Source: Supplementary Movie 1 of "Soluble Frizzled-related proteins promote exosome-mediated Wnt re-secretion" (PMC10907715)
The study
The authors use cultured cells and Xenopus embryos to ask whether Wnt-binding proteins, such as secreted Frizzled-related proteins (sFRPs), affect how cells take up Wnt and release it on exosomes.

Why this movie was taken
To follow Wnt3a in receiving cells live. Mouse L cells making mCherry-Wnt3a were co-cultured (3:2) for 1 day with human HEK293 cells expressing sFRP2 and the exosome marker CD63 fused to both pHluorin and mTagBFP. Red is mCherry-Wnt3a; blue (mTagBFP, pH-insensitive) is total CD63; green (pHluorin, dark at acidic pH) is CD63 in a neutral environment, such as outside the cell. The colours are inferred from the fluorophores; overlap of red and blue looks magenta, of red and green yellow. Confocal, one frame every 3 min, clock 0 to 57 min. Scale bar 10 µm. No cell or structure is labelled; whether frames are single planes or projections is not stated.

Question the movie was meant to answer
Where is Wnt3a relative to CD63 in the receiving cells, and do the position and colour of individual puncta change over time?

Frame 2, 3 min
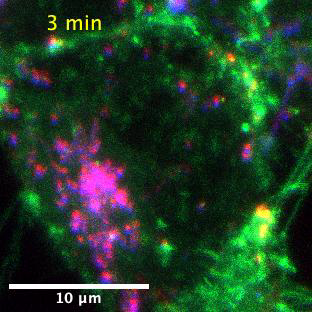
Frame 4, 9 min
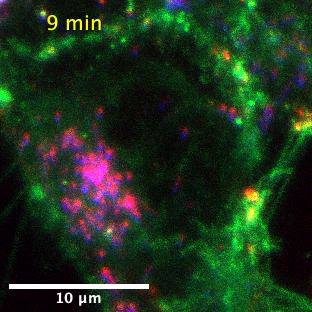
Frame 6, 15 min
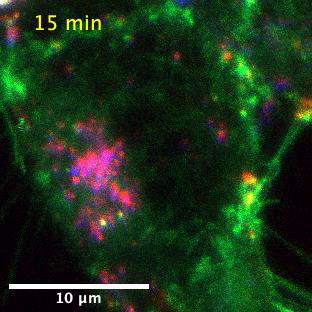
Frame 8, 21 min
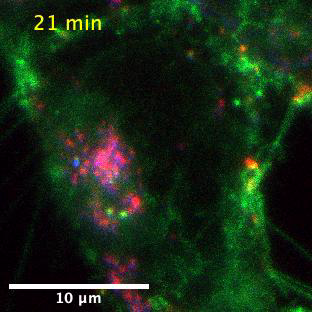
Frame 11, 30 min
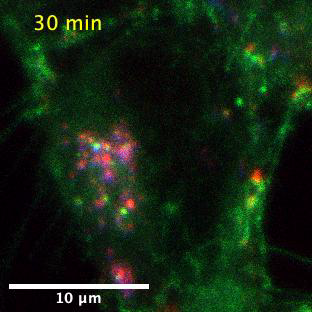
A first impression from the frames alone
Acidic Wnt3a compartments gain neutral CD63 signal one by one and keep it. The frames show an almost wholly pHluorin-dark cluster at 0 min, one or two clear pHluorin spots up to 15 min, and about 9 to 12 at 39-48 min. Wnt3a and mTagBFP fade over the same period. Several spots stay bright for tens of minutes. Endocytosed cargo normally moves toward lower pH, and fusion with the surface gives a sudden, short pHluorin burst, so slow and lasting gains inside the cell fit neither. Inference: luminal pH rises in single compartments, through reduced proton pumping, leakage, or a non-degradative Wnt3a/CD63 compartment. Light damage from exciting mTagBFP is a serious alternative. So is less acidic material coming into focus, because absolute pH was not calibrated.

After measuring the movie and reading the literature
Wnt compartments slowly light up during imaging
In one cell filmed for an hour, compartments holding the swallowed signal protein Wnt3a gained a glow that marks lost acidity, and the one compartment that could be followed reliably did so over about 15 minutes, which fits a single sudden release at the cell surface poorly but could be caused by the imaging light.

First, the limits: this is one cell in one movie. The tests that would separate inside from outside, or biology from light damage (z-stack, acid wash, dose series, damage reporter, no-sFRP2 control), are absent, and the other two movies lack the pH reporter.

Seen: the receiving cell has a perinuclear cluster holding Wnt3a and CD63. It starts almost dark for pHluorin, as acidic late endosomes should. The share of Wnt3a puncta that are locally green rises from 0 of 49 to 16 of 30 at 42 min and 17 of 25 at 57 min, against 1 to 7% at random positions. Clear green spots rise from 0-5 to 12, while light in the whole frame falls about threefold.

One bright punctum could be followed by hand from 12 to 57 min. It is strongly red and without green until 27 min; green then climbs through six frames and stays high. A ramp fits better than one or two steps. Focus drift cannot easily explain this object, and a single surface fusion should finish between two frames. Red is clipped, so only its persistence, not its constancy, is shown.

Against a general claim: linking all red puncta gives only 0 of 6, 1 of 16 or 3 of 21 gains depending on the gate, one loss, and one gain that is a jump. Identities swap in the crowd, so this neither proves nor refutes 'one by one', but the gradual trace is established for one punctum only. A junctional control punctum failed.

The authors show this event. Fig. 1x appears to arrow the same punctum, and Supplementary Fig. 8 describes gradual green accumulation. They conclude secretion. The secure trace fits a single fusion poorly, but serial fusion or a slow pore at the upper or lower surface remains possible.

A pH rise in place is my favoured reading, uncalibrated. Light damage is its likeliest cause: violet excitation, heavy signal loss and a retracting edge. A physiological route has precedents: V-ATPase disassembly in lysosome re-formation, less acidic MVBs favoured for secretion, Dictyostelium postlysosomes (abstract). The parent reporter paper shows the opposite change after uptake.

Verdict: the cluster-wide gain is real and already in the source paper. What remains is a caution, from one punctum, about counting pHluorin-positive puncta as released exosomes (Supplementary Fig. 9). An acid wash at low violet dose would decide it.

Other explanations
1. Re-secretion by fusion with the plasma membrane (authors' reading), about 20%. For: exposed pHluorin lights up; a trapped exosome patch would stay bright; one linked track gains green in a single frame, identity uncertain. Against: a single fusion should give a step within 3 min (established knowledge), but the secure trace is a ramp of about 15 min and stays compact within the cluster. Serial fusions or a slow pore are not excluded.
2. Fusion or kissing with green compartments, about 9%. For: a green neighbour lies about 10-17 px away at 24-39 min and other green spots 8-10 px away at 48-51 min. Against: at 24-39 min the neighbour remains separate and bright while the punctum gains.
3. Green material coming into focus, about 9%. For: drift, shape change, no z. Against: the followed red punctum was bright before it gained green, and sharpness does not jump. It can still explain part of the cluster count.
4. Optical effects (photoconversion of red or blue protein, loss of FRET as they bleach, display unmasking), about 7%. For: green rises as red and blue fall. Against: the followed punctum turns green while its red is still strong, though clipped, and some linked puncta stay dark.

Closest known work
Nearest: PMC10907715 (source, passages opened), same event read as secretion. New relative to it: only the kinetics of one punctum (ramp, not step) and the doubt this casts on location.
PMC7190671 (passages opened): parent reporter with mScarlet; fusion at cell edges, and endocytosed exosomes losing green in a median 7 min. Here the change is the reverse, in a perinuclear cluster.
PMC11151095 (passages opened): reversible V-ATPase disassembly, re-formed lysosomes more neutral; same direction, other cells and cargo, hours.
PMC8919340 (passages opened): less acidic MVBs favoured for exosome secretion; no single-organelle Wnt trace in the passages read.
PMC8289845 (passages opened): NH4Cl raises CD63-eGFP fluorescence, bafilomycin raises CD63-EV release; drug-induced.
PMC5450189 and PMC2796722 (abstracts only): lysosomes neutralise, or lose V-ATPase, before exocytosis; the first in Dictyostelium.
PMC4510924 (abstract only): blue light permeabilises lysosomes in lipofuscin-loaded cells; different dose and cells. PMC3105540 was not available.

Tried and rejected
Automatic tracking of the bright punctum jumped to another object after frame 14; guided positions used instead. Linking all red puncta swaps identities; repeated with three gates, it supports few gains and gives one loss and one step-like gain, so a puncta-by-puncta claim was dropped. A junctional punctum as a neutral-pH bleaching control failed: its net green itself rose from 1 to 94 and fell to about 40 as local background changed. The upper-right cell is no clean control. Low-threshold spot counts were rejected because negative peaks match positive ones. Literature searches found only general phototoxicity or sensitizer studies, none showing this in ordinary confocal imaging.

